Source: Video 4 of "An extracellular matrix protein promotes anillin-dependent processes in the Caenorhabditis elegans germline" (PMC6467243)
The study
The authors image the germline of living, anaesthetised young adult C. elegans hermaphrodites, deplete proteins by feeding RNAi or use mutants, and ask whether the extracellular matrix protein HIM-4 (Hemicentin) affects the actomyosin scaffold protein anillin (ANI-1) inside the cells.

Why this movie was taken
It is one of a set of photobleaching (FRAP) experiments on the rachis membrane, done in the mitotic zone of the gonad. The worm expresses GFP::ANI-1, which reports where anillin is, and HIM-4 has been depleted by RNAi; a separate movie shows the control. A region is bleached with a laser and then followed by single-plane spinning disk confocal imaging. The left panel appears to be the GFP signal in greyscale (bright = more GFP) and the right panel the same view inverted (dark = more GFP). The printed clock runs from 0 to 306 sec, about 3 s per frame if evenly spaced (the methods state 20-s intervals). No scale bar is seen in the frames supplied.

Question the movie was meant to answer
What happens to GFP::ANI-1 fluorescence in the bleached region over time when HIM-4 is depleted?

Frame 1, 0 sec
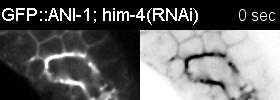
The distal gonad of the worm is a syncytium: mitotic germ cells sit around a shared cytoplasmic core, the rachis, and each stays open to it through an actomyosin-rimmed bridge. Anillin (ANI-1) binds actin, myosin, septins and membrane lipids in other systems, so it probably helps anchor the contractile cortex that lines the rachis and keeps these openings stable. HIM-4 is secreted outside the cells, so any effect of its loss on anillin must pass through the membrane or arise indirectly. Bleaching will test how tightly ANI-1 is held: return of GFP::ANI-1 would mean unbleached molecules arrive by cytoplasmic exchange or by sliding along the cortex, whereas a lasting gap would mean little turnover.

In this HIM-4-depleted gonad, germ cells still concentrate ANI-1 on the rachis surface, far above the faint signal on the partitions between neighbouring cells, which join the lining at several points. The lining is uneven, with weak stretches and a cluster of irregular bright clumps farther along. These could be cell openings, membrane leaving the single focal plane, or real disorganisation, which needs the control to judge. No clear-cut bleached gap is evident, so this is probably the pre-bleach state.

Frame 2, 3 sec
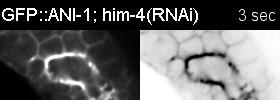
The rachis lining did not visibly change over these 3 s. Germ cells hold ANI-1 in the same pattern along the shared core, and the faint partitions meet the lining at the same points. No stretch has abruptly lost GFP::ANI-1, so the bleach has probably still not been delivered, and these two frames serve as a baseline.

The weak stretches, including the break between the long continuous lining and the neighbouring bright spot, keep their positions and neither fill nor widen. They therefore look like standing features of this gonad, such as openings into germ cells or membrane leaving the focal plane, rather than fast cortical flow or rapid clumping of anillin. A steady pattern does not mean the molecules are fixed: ANI-1 could be exchanging with the cytoplasm in balance, which only bleaching can reveal.

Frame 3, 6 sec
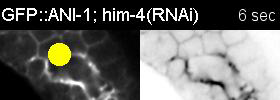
The bleach has now been delivered. The stretch of rachis lining beneath the upper row of germ cells has abruptly lost most of its GFP::ANI-1 signal, with the targeted region marked by a disc. Anillin itself is presumably still there: bleaching destroys the fluorophore, and the core keeps its outline, with a faint trace of lining and the germ cell partitions still meeting it. This looks like neither rupture nor retraction of the cortex.

The lining on the opposite side of the core stays bright, so the loss is local. The flanks just outside the disc also dim, probably from spread of the laser light, although bleached molecules moving outward could contribute. These flanks and the cytoplasm are now the possible sources of unbleached ANI-1. Refilling from the edges inward would suggest movement along the cortex, whereas even refilling would favour exchange with the cytoplasm. No recovery can be judged yet.

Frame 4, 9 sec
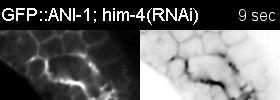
The bleached rachis lining has not visibly regained GFP::ANI-1 over these 3 s. With the target marker gone, the germ cells' side of the core appears as a thin, faint but continuous line, still joined by the partition between two germ cells. This supports the earlier reading that the laser removed fluorescence and left the cortex intact. The inverted view, which the marker never covered, shows this stretch about equally weak in both frames, so its reappearance in the other view is not recovery.

The residual signal is graded, lowest toward the neighbouring upright lining and rising toward the bright flank farther along. That slope could be the start of ANI-1 sliding in from one side, but it has not advanced, so it more likely reflects uneven bleaching or uneven starting levels. If freely diffusing cytoplasmic ANI-1 exchanged with the cortex within a second or two, substantial refilling would be expected by now. Slower binding turnover remains possible.

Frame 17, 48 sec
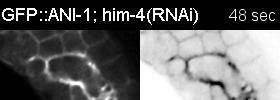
ANI-1 on the rachis lining is turning over: unbleached GFP::ANI-1 has returned to the bleached stretch over tens of seconds. The line beneath the germ cells strengthens slightly by 15–21 s, is clear by 30 s, and by 48 s is continuous from the upright lining to the bright flank, with just under a third of the visible loss regained. This supports the slower binding turnover left open earlier, and shows that the cortex there kept sites able to take up anillin.

The refilling is not even. The end next to the unbleached upright lining leads and has gained about half again as much as the middle, while the upright lining itself loses a few per cent; both fit ANI-1 moving along the cortex from that side. The middle also gains steadily, so exchange with a pool off the membrane may contribute. The faint signal of the core stays dimmed while the lining refills, so much of it is probably out-of-focus lining rather than a freely mixing cytoplasmic pool.

Germ cell partitions below the opposite lining come into view, suggesting slight tissue or focus drift, which could affect brightness. Whether HIM-4 loss changes this rate requires the control.

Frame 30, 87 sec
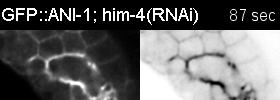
ANI-1 keeps returning to the bleached rachis lining, and just as fast as before: the stretch beneath the germ cells gains about as much signal in these 39 s as it did between 9 and 48 s. More than half of the visible loss is now restored. Exchange is therefore far from balance, with bleached molecules still leaving and unbleached ones arriving in excess.

The middle now gains at least as much as the end beside the upright lining, so the refilling is no longer led from that side. That fits binding all along the stretch, although molecules that entered at the end could also have spread inward. The flank loses a little signal while the stretch gains, and the line is nearly even by 87 s. This fits mixing along the cortex, although imaging bleaching or focus drift could do the same: the spots beyond the break also weaken slightly.

The break between this lining and those spots stays weak while the neighbouring cortex refills. This supports a standing feature, either a stretch that binds little ANI-1 or membrane outside the focal plane. The core and germ cell partitions keep their arrangement, so anillin is being exchanged within a stable structure.

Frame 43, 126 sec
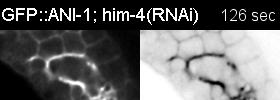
ANI-1 on the bleached rachis lining is still being replaced, though more slowly: the stretch gains roughly three quarters as much as in the previous 39 s, and about three quarters of the visible loss is now restored. The slowing is expected as the bound and source molecules come to carry similar fractions of unbleached GFP. The stretch becomes smoother and blends with its flank, though its middle remains a little weaker than the end near the upright lining. The opposite lining is close to the display limit, so a comparison with it cannot show whether an immobile fraction remains.

Unbleached cortex changes too. The upright lining and the short ANI-1-rich streak outside it both brighten, while the corner joining the upright lining to the opposite side weakens and leaves a more obvious gap. The nearer of the two spots beyond the break weakens as the farther one becomes more elongated. Such local changes in different directions probably reflect membrane tilting through the single focal plane, though slow cortical remodelling is possible. Part of the gain on the bleached stretch could therefore also come from focus. The break itself still does not fill, and the germ cell partitions stay in place.

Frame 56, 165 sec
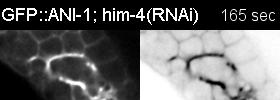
ANI-1 recovery on the bleached rachis lining is levelling off. The stretch gains only about a third of what it gained in the previous 39 s, and this small rise is matched by unbleached cortex: the upright lining and the spots beyond the break brighten by a similar proportion. Relative to them the stretch no longer gains, so exchange with its unbleached sources is probably close to balance, and the shared rise is more likely slight focus or tissue drift. About a third of all the signal regained so far arrived after 87 s, so the exchange took minutes rather than tens of seconds.

Levelling off does not mean exchange has stopped: anillin probably still binds and leaves, with arriving and departing molecules carrying about the same fraction of unbleached GFP. Whether a fixed fraction remains cannot be read by eye.

The cortex keeps its pattern while its anillin turns over. The lining still ends abruptly at the break, which stays weak, the weak corner toward the opposite side persists, and the two spots beyond the break remain distinct. This stability suggests that local binding sites, or the membrane's position in the focal plane, set the pattern.

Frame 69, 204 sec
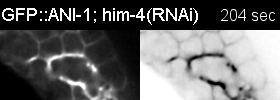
ANI-1 on the bleached rachis lining brightens a little more over these 39 s, by slightly under a tenth. The spots beyond the break, which were never bleached, brighten by a similar amount and the faint signal in the core rises too, whereas the upright lining holds steady. Most of this late gain is therefore probably shared drift toward better focus, although a slow remainder of anillin exchange could add to it. The lining keeps its sharp end at the weak break.

Other small changes occur away from the bleach. The ANI-1-rich streak outside the upright lining becomes slightly brighter without clearly lengthening, while the thin arc linking it to that lining fades. Meanwhile, the irregular clumps at the far end of the core become less distinct. These regions lie where membrane probably curves through the focal plane, so slight tissue drift is the simplest explanation; local cortical remodelling could also contribute. The germ cell partitions hold their positions, so the syncytial architecture remains intact.

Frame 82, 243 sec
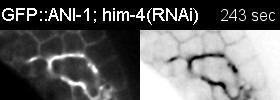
ANI-1 on the bleached rachis lining rises only slightly further, and much of the stretch now reaches the display limit it showed before the bleach. The unbleached upright lining and the spots brighten too, and the core's faint signal continues to rise. The refilled stretch has kept roughly the same strength relative to those spots for about two minutes, as expected if exchange is near balance and the shared rise comes from focus or tissue drift.

The break beyond that stretch is now filling: a band of ANI-1 running from the end of the lining toward the spots strengthens, and so does a faint band beyond the spots, leading toward the clumps. The cortex is therefore probably continuous there, with less anillin or with membrane tilted out of the focal plane, which weakens the idea of a simple opening into a germ cell. Because unbleached cortex beyond the spots changes in the same way, tilt into the focal plane is more likely than anillin spreading from the refilled stretch.

The clumps at the far end of the core blur further, while the fold joining the opposite lining to them stays visible. The germ cell partitions keep their arrangement, so the syncytium's overall layout is stable.

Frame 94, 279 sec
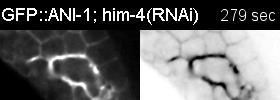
ANI-1 on the bleached rachis lining holds nearly steady over these 36 s. The stretch beneath the germ cells is continuous and mostly at the display limit, so small further gains would be hidden, but there is no sign that the cortex is losing the anillin it regained. In this HIM-4-depleted gonad, much of the cortical ANI-1 is therefore exchangeable within a few minutes. The size of any fixed fraction, and whether HIM-4 loss alters it, need corrected intensities and the control.

The band across the break strengthens further and now nearly joins the nearer spot to the end of the lining, which supports a continuous cortex there. Beyond the spots, the band toward the clumps also strengthens, so the outline of the core is becoming more complete on that side. The partition meeting the middle of the refilled stretch weakens, and the clumps blur. The upright lining also shifts slightly toward the core's centre. Continued tissue or focus drift through curved membrane explains these opposite changes better than anillin gain in one place and loss in another.

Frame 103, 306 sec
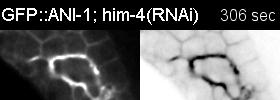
ANI-1 on the bleached rachis lining ends the movie steady, five minutes after the bleach, with no further gain in these last 27 s. Over the whole recording, this HIM-4-depleted cortex regained more than half of the visible loss by about 90 s and about three quarters by 126 s; after that it rose slowly, mostly in step with unbleached cortex. ANI-1 is therefore probably held by reversible binding to a longer-lasting scaffold, resupplied by movement along the cortex and perhaps from a cytoplasmic pool. The movie cannot apportion these routes, or say whether HIM-4 loss speeds, slows or limits exchange without the control.

The break has filled the most in this interval: the lining now runs almost without interruption into the spots, and a band beyond them reaches toward the clumps. The streak outside the upright lining weakens, the partition at the middle of the refilled stretch nearly fades, and a partition beyond the spots becomes slightly clearer. These opposite changes fit continued drift through curved membranes better than general anillin gain or loss; the germ cells keep their overall arrangement around the core.

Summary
Germ cells of the distal gonad share a cytoplasmic core, the rachis, and concentrate anillin (ANI-1) on its cortical lining far more than on the partitions between cells. In this HIM-4-depleted gonad, the lining was unevenly loaded before bleaching (0–3 s). The laser removed most GFP::ANI-1 fluorescence from one stretch by 6 s, leaving a faint, intact line at 9 s. Unbleached ANI-1 then returned at a nearly constant pace until about 90 s, more slowly to about 126 s, and with little gain relative to unbleached cortex afterwards. A slow rise in raw brightness continued to about 250 s, but the spots beyond the break, the upright lining and the core brightened as well, so most of it was probably focus drift. The end beside the upright lining refilled ahead of the middle, which suggests movement along the cortex, while the steady gain in the middle leaves room for exchange with a cytoplasmic pool. ANI-1 therefore seems to bind reversibly to a longer-lasting cortex.

The broad layout of the syncytium held, but the core shifted slightly, the partition joining the middle of the bleached lining faded by 306 s, and a break in the lining filled between about 200 and 306 s. Focus or tissue drift is the likely cause.

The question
When HIM-4 is depleted, GFP::ANI-1 fluorescence in the bleached rachis lining recovers substantially. It regains about 30% of the visible loss by 48 s, 56% by 87 s and 76% by 126 s, reaching half of its final gain about 70–80 s after the bleach. By 243–306 s it is back near its starting display level. The completeness is uncertain, because the stretch was at the display limit before bleaching and again at the end, and drift brightened other cortex.

In the control GFP::ANI-1 movie, bleached with a marker of about the same size in the frame, the lining regains only about 11% by 48 s, 24% by 87 s and 57% by 306 s, and it is still rising. ANI-1 thus returns faster, and to a higher level within five minutes, in the HIM-4-depleted gonad. This suggests that HIM-4 helps hold anillin more stably at the rachis surface. It rests on one gonad per condition with clipped, uncorrected intensities and no scale bar, so several gonads are needed. The control's slow return resembles that published for the rachis lining: myosin (NMY-2) recovers with a half-time near 104 s and about half of it mobile, and the anillin-related ANI-2 is mostly immobile [PMC6224597].

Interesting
1. The bleached stretch refilled first at the end beside the upright lining, which itself lost a few per cent of its signal, and later in the middle. ANI-1 may slide in along the cortex as well as bind from the cytoplasm. The core's faint signal stayed dimmed near the bleach for about two minutes, and near the bleach in the control for five, so much of it is probably out-of-focus lining and not a freely mixing pool. Confidence is moderate to low, because the stretch is short. Bleaching regions of different widths would help: recovery time should grow with width if lateral movement dominates.

2. A break in the lining stayed weak in ANI-1 while its neighbour refilled, yet by 306 s a band nearly closed it, and another strengthened beyond the spots. This could be tilted membrane, an opening into a germ cell, or cortex with few binding sites. I favour tilted membrane, with moderate confidence, because unbleached regions changed in step. Z-stacks with membrane and myosin markers would distinguish these.

3. Irregular ANI-1 clumps at the far end of the core blurred, mostly between about 165 and 264 s. They could be clustered germ cell openings, folded rachis membrane, or cortex disorganised by HIM-4 loss. I am confident that they exist, but not of the cause. Three-dimensional imaging of control and depleted gonads could test whether they are specific to depletion.

